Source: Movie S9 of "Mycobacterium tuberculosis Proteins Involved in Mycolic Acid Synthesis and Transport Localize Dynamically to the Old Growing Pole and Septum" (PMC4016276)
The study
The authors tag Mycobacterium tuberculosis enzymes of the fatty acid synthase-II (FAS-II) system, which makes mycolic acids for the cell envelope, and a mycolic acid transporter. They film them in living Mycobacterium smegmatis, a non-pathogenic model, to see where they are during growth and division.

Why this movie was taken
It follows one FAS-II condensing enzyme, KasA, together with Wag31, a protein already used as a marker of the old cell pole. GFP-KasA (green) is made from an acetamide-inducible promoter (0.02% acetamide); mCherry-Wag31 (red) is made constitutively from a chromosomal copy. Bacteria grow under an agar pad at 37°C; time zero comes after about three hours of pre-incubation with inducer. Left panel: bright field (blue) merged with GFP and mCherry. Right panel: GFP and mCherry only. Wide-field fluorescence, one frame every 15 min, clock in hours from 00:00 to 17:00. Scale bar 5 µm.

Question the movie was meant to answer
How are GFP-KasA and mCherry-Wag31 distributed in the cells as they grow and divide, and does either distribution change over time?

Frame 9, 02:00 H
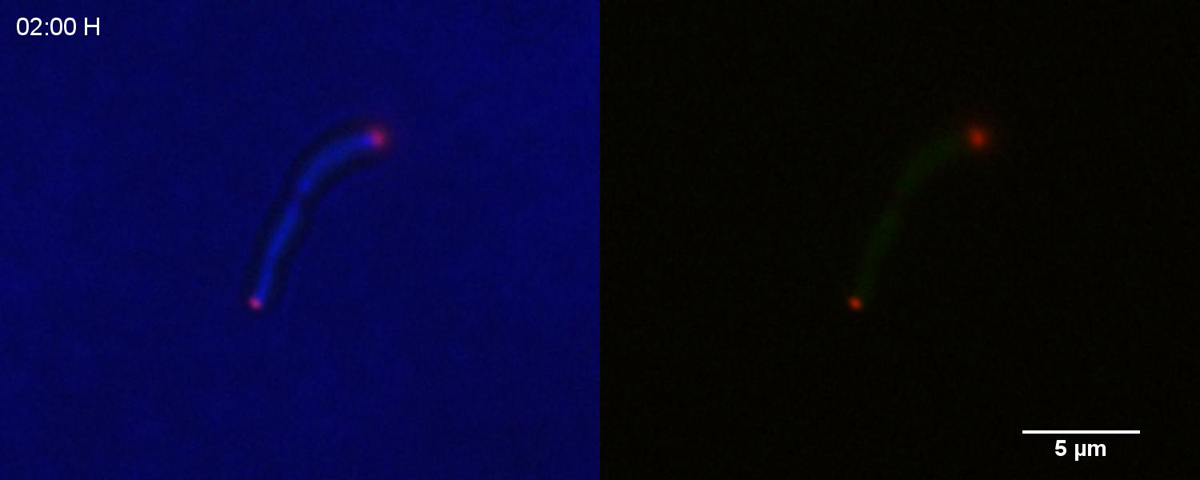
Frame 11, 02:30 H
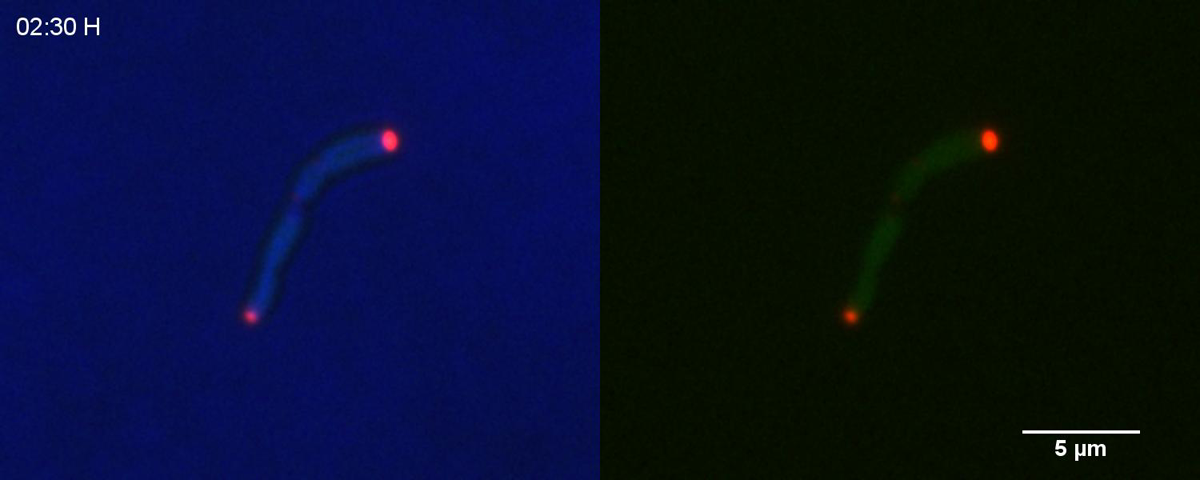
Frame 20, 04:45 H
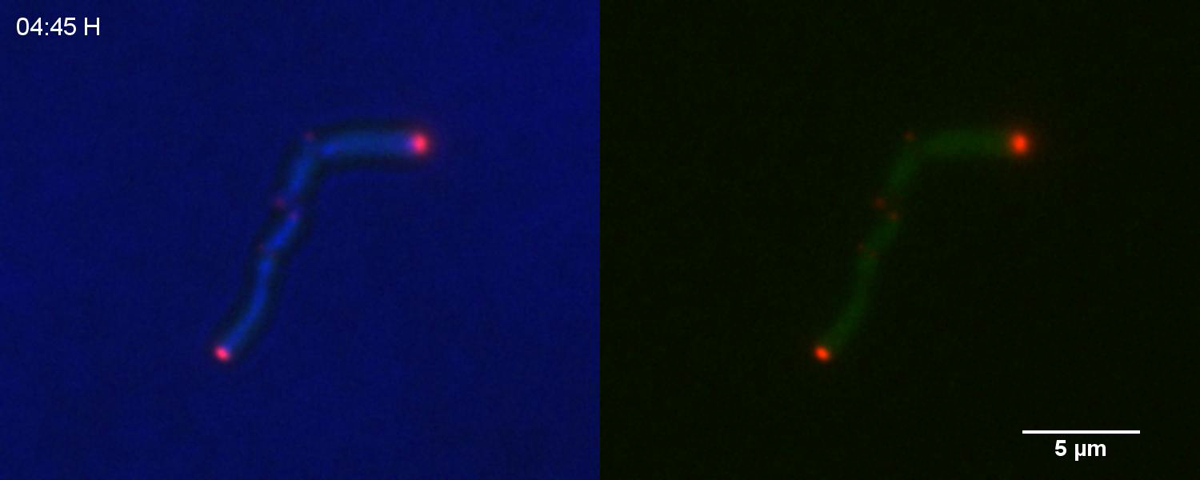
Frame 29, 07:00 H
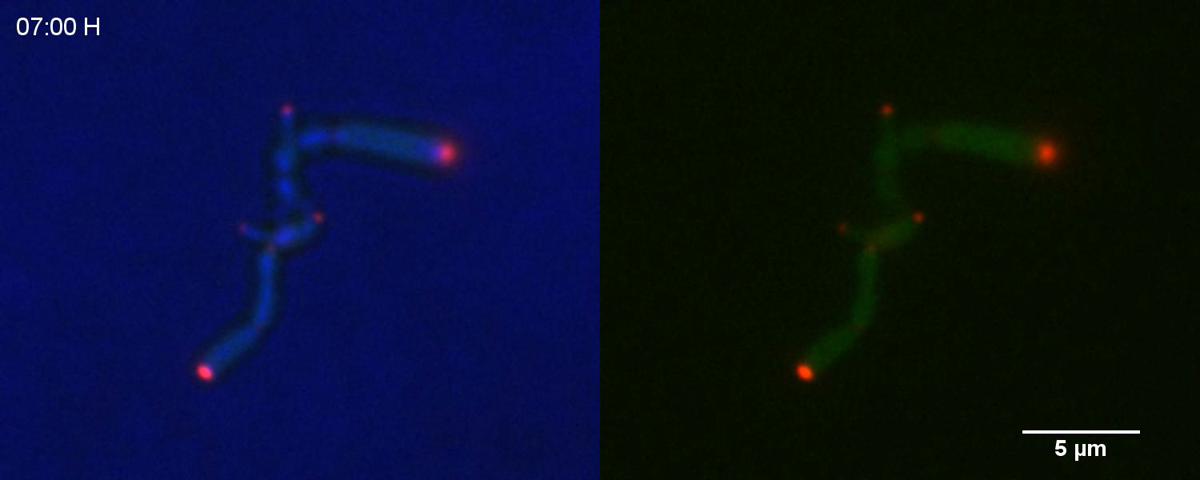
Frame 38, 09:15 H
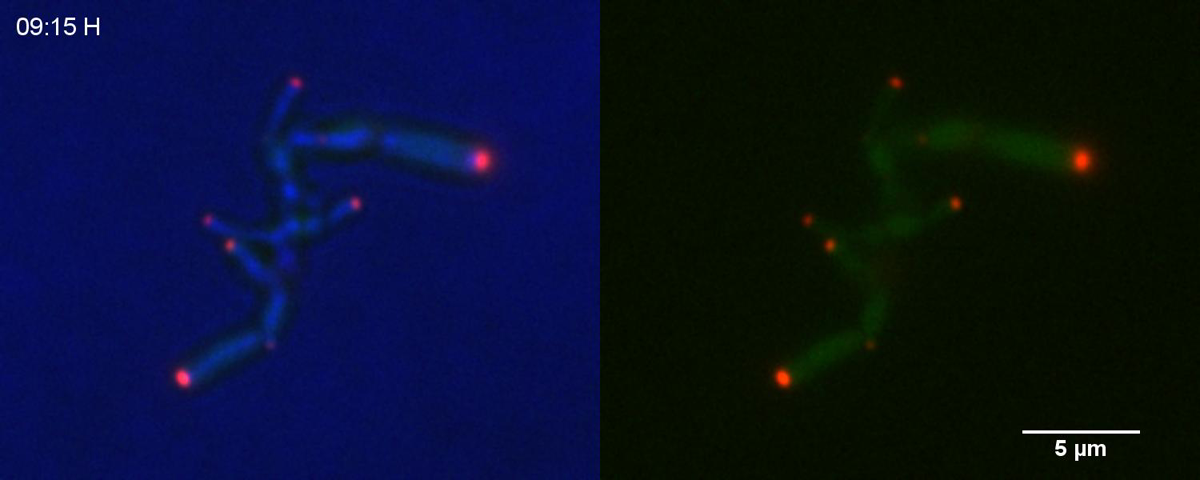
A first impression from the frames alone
Apparent side branches extend the inner segments in a straight line, as expected for new poles escaping a hinged septum. The Wag31 spot at the kink is present from about 02:15-02:45, before the bend becomes sharp, and then sits on its outer corner. The later projection runs roughly in line with the inner segment, while the old-pole arm leaves at an angle. In the sister, the outgrowth also continues the line of the short inner segment, and the arm joins its side. This favours a septum that opened on one side, with the inner segment's new pole growing straight past the still-attached daughter, over a true branch from the side wall. Wag31/DivIVA proteins are thought to prefer strongly curved membrane, so the corner could also recruit Wag31 without any septum. The hinge is inferred, not seen.

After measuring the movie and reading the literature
Apparent branches are probably hinged sister cells
At the two places examined, what look like side branches are most likely sister cells that divided, stayed attached at an angle, and grew past each other from their new ends, although the attachment itself was not seen.

Two tests that would settle this, a wall or membrane label in this strain and photobleaching of one arm, cannot be done on the movie. The hinge and septum closure in S9 are therefore inferred.

Mycobacteria grow from their ends and divide by a cross-wall; Wag31 gathers there and then marks the two new ends. The question is whether the projections in S9 are branches or the new ends of sisters still joined.

The observation holds. In the brighter-pole cell an internal Wag31 spot appears at 02:15, when the cell is already bent 34°; the bend is 54-62° from 03:15. Wag31 becomes a pair at 2 of 2 sites. In the brighter-pole cell the projection lies within 1-12° of the inner segment in 6 of 6 frames, the arm at 84-94°. In the sister, collinearity is by eye.

The interpretation is favoured but not proven. In 1 of 2 sites, the sister, one focus leads the outgrowth and the other ends on the arm's free tip, as a septum would give. In the brighter-pole cell the second focus fades, and the later opposite tips have an inferred owner. Diffuse GFP-KasA dips to 0.60-0.70 at the kink, beyond control in 8 of 8 frames, but the sister's dip is beyond control in 0 of 9. GFP is nearly equal in inner segment and proximal arm in 3 of 5 later frames, so S9 does not itself show separate contents.

Other movies give one event each. S6: free GFP differs up to 2.2-fold across a bend, and two tips grow beyond the crossing. S10: a side arm is nearly GFP-free beside a bright rod, though it was present from the start and its local background is uneven. S13: a membrane marker outlines crossing rods separately.

I give hinged sisters about 80%, an abnormal pole at an unresolved septum, as in the ami1 mutant, 11%, and a true branch 8%.

The result is ordinary. Hinged V separation is known in M. smegmatis. The source paper's Fig 5 scheme draws angled, overlapping daughters with paired Wag31, and Fig 7 shows septa at such sites, though the text I searched does not discuss it. What remains is a caution that hinged sisters can resemble branches; no wild-type control here tests it.

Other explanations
(1) True branch from a continuous wall or corner, Wag31 recruited by curvature: about 8%. For: the spot sits on the outer corner, the cell was already bent 34° when it appeared, GFP is near equal across the kink in 3 of 5 later frames, and the sister's dip is within control. Against: foci pair at 2 of 2 sites, both sister foci end on tips, collinearity.
(2) Ectopic pole at an unresolved septum of a chained cell, as in the ami1 deletion mutant (PMC5430687): about 11%. It shares the septal origin and can also give a line-continuing projection; the data here do not cleanly separate it. The sister's two tips favour two ordinary new poles.
(3) Chance overlap of separate cells: below 1%; the lineage is followed from one rod.
(4) Imaging artefact: below 1%; focus and brightness jump (f6, f9), but foci and geometry persist for over 20 frames.

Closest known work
Nearest, opened by passages: PMC4999543: M. smegmatis daughters separate in about 10 ms and remain joined by a hinge in a V. Same species and geometry; the passages I read do not describe the later growth of new poles past each other. PMC5430687, opened by passages: the ami1 deletion mutant makes lateral buds, many at the septum with DivIVA (165 of 226 branched cells), none reported in wild type; similar shape, read as ectopic poles. PMC3438161: abstract only. PMC4016276 Figs 5 and 7 (opened) draw or show the arrangement without naming it. Left as new: only the frame-by-frame description of the outgrowth and the caution that it can resemble branching.

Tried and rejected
GFP loss from the old-pole compartment at f53-56: its boundary is at a later septum, not the original kink, so it does not bear on frames 10-34. GFP of inner segment, projection and arm at f26-34: no consistent difference, confounded by width. Sister GFP dip: not beyond control. Automatic ridge tracing at f24 jumped to the arm and was not used. A search for hinged daughters mistaken for branches returned nothing relevant.

